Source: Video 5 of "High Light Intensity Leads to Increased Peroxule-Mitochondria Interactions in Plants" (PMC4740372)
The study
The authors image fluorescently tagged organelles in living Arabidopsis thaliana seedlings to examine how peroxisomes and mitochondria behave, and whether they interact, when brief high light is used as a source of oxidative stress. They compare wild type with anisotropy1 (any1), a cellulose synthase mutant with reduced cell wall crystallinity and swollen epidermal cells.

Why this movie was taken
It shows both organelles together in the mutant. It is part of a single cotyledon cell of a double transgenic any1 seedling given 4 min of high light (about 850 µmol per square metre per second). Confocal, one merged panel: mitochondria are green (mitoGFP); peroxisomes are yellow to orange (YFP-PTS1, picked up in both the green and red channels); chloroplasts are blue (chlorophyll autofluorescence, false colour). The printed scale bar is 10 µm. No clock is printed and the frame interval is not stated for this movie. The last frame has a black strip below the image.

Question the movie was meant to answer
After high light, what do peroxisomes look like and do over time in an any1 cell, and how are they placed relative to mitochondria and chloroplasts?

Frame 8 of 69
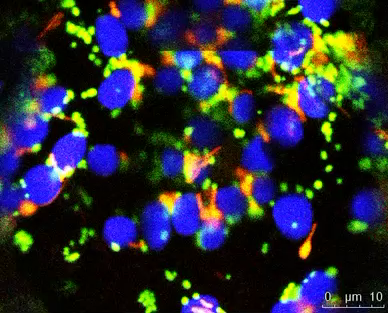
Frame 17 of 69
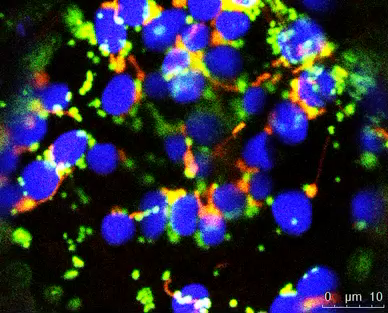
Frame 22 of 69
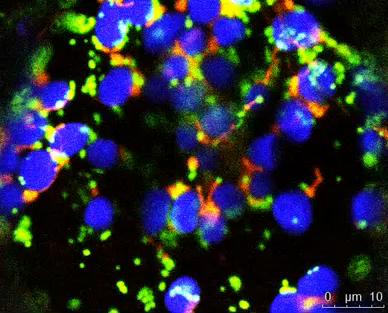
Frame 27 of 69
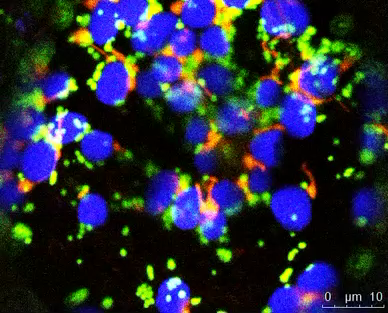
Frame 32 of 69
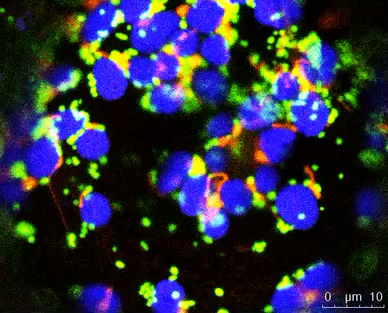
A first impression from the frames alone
A faint rounded haze ringed by chloroplasts, peroxisomes and mitochondria may be the nucleus, making this group a perinuclear cluster. Seen: the gap inside the central chloroplast group is not black like the vacuole. It holds a diffuse, dim signal in both the green and red channels, several micrometres across. It stays through most of the movie and is clearest from about frame 32. Chloroplasts line its edge, peroxisomes fill the slots between them, and some tubules run along its border. The group keeps together while other chloroplasts move several micrometres. Inference: un-imported YFP-PTS1 in the nucleus, or a cytoplasmic pocket, would give this signal. Established: chloroplasts can cluster around the nucleus under stress in other plants, with proposed H2O2 signalling. If this is the nucleus, the anchored forked peroxisome sits between chloroplasts and nucleus, where peroxisomal catalase could affect that signal. The notes do not explain this haze.

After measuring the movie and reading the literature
Dim patch among chloroplasts, possibly the nucleus
In one light-stressed leaf cell, a dim glow about 5 by 9 micrometres lies between chloroplasts, peroxisomes and mitochondria; it is more than sideways glare and may be the nucleus, but nothing marks the nucleus and chloroplasts resting on it are already well known.

Whether this patch is the nucleus cannot be tested here: there is no nuclear marker, z-stack, before-light view or wild-type match, and the evidence is one patch in one cell.

What is seen is a dim glow, red and green together, in a gap between chloroplasts of a light-stressed any1 cotyledon cell. Leaving out a focus loss in frames 3-7, it persists through frames 8-69, about 2.7 to 4.4 times redder than dark areas equally close to bright organelles, and almost free of chlorophyll signal. Its green contrast is weak at first, 1.5 to 2 fold in frames 8-11.

Sideways glare does not explain it. A notch beneath the same cluster, with similar bright surroundings, reads red 12 and green 6 against 47 and 32. Over frames 60-67 the patch is level from rim to middle, while other dark areas fade away from bright objects. A fitted glare model predicts a third of the signal, but fits poorly.

Several measurements count against a nucleus. The outline is 9.1 by 4.6 µm and irregular, and the core is uneven in the longer aligned stack. No nucleolus-like hole is seen. The late free edge is graded over about 2 µm. Brightness follows the surrounding organelles (r 0.85), and a defocused yellow area overlies it in mid-movie; blur from above or below is therefore still possible. Diffuse cytoplasm would have the same colour, and Movie S1 shows dim bands of it. That bright organelles rarely cross the core is partly circular. I give the nucleus about 50%.

The claim that the cluster holds together is not supported over frames 32-68: seven nearby chloroplasts moved 3.1-8.0 µm, within the 1.4-13.4 µm range of thirteen others. In five companion movies, four frames each, no equivalent was seen, but none is a fair control.

The source text passages, Methods and Figures 2, 3 and 4 do not describe a nucleus; they treat chloroplasts as the centre of clustering.

If it is the nucleus, its ring of chloroplasts is expected: chloroplasts attach to nuclei in Arabidopsis mesophyll and move them under strong blue light, and 99% of leaf epidermal cells have a plastid at the nucleus. Chloroplasts at the nucleus supply it with hydrogen peroxide in high light in N. benthamiana. What would be left is peroxisomes and their tubules in the slots between, in one cell. Any effect of light, mutation or catalase is untested.

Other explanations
1. Cytoplasmic pocket with diffuse un-imported fluorophore, about 25%. For: same colour expected, irregular shape, broad dim brown bands in S1. Against: bright organelles are mostly at its border, though that measure is circular.
2. Blur from peroxisomes or mitochondria above or below, about 20%. For: r 0.85 with ring red, 0.77 with ring blue, 0.70 with a vacuole area, frames 31-69; defocused yellow area over it in about frames 28-47; graded edge; uneven core. My controls test sideways glare only, not axial blur. Against: flat distance profile in frames 60-67; a shared gain or focus change would also give these correlations.
3. Sideways glare or compression, under 5%: the matched notch is dark.
4. Autofluorescence or other, a few per cent, untested.

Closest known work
Nearest: PMC4911103 (opened): chloroplasts attached to nuclei in Arabidopsis mesophyll cells and about half of plastids attached in wild-type pavement cells; under strong blue light they drive nuclear movement. Same: species, strong light, chloroplasts on nuclei. Differs: no peroxisomes or mitochondria in the passages read, not any1.
PMC5498514 (opened): 99% of 1,213 Arabidopsis leaf epidermal cells have a plastid touching the nucleus. Differs: stromules, no peroxisomes in passages read.
PMC5491514 (opened): in high light, nucleus-associated chloroplasts pass H2O2 to nuclei in N. benthamiana; peroxisomal contribution discussed and judged minor.
PMC8876790 (opened): review of chloroplast-nucleus association and perinuclear clustering.
PMC9802074 (opened): 3D EM of Arabidopsis mesophyll; light increases chloroplast-peroxisome-mitochondrion complexes.
PMC7076399, PMC9305541 (openings only): chloroplast clustering around nuclei in protoplasts; catalase in nucleus and peroxisomes.
Left as new, only if the patch is the nucleus: peroxisomes and peroxules in the slots between chloroplasts and nucleus in 1 any1 cell.

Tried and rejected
Sideways glare: rejected by the matched notch and distance profile, less firmly by the poorly fitting model. Vacuole: the patch is about 4 times brighter in red and 6 in green than far dark areas. Chlorophyll: blue near background. Duplicate frames: none. Organelle exclusion: dropped as proof because circular. Cluster cohesion: not supported over frames 32-68. Texture persistence (0.74 at lag 1, 0.44 at lag 8) does not separate nucleus from blur. Other dim pixels exist outside the patch: 1,000 px, greener (R 24, G 36), mostly at blurred organelle edges by eye. Movie S4 has a chloroplast-bounded gap that looks black at frame 1, not measured. A check failed on an import.

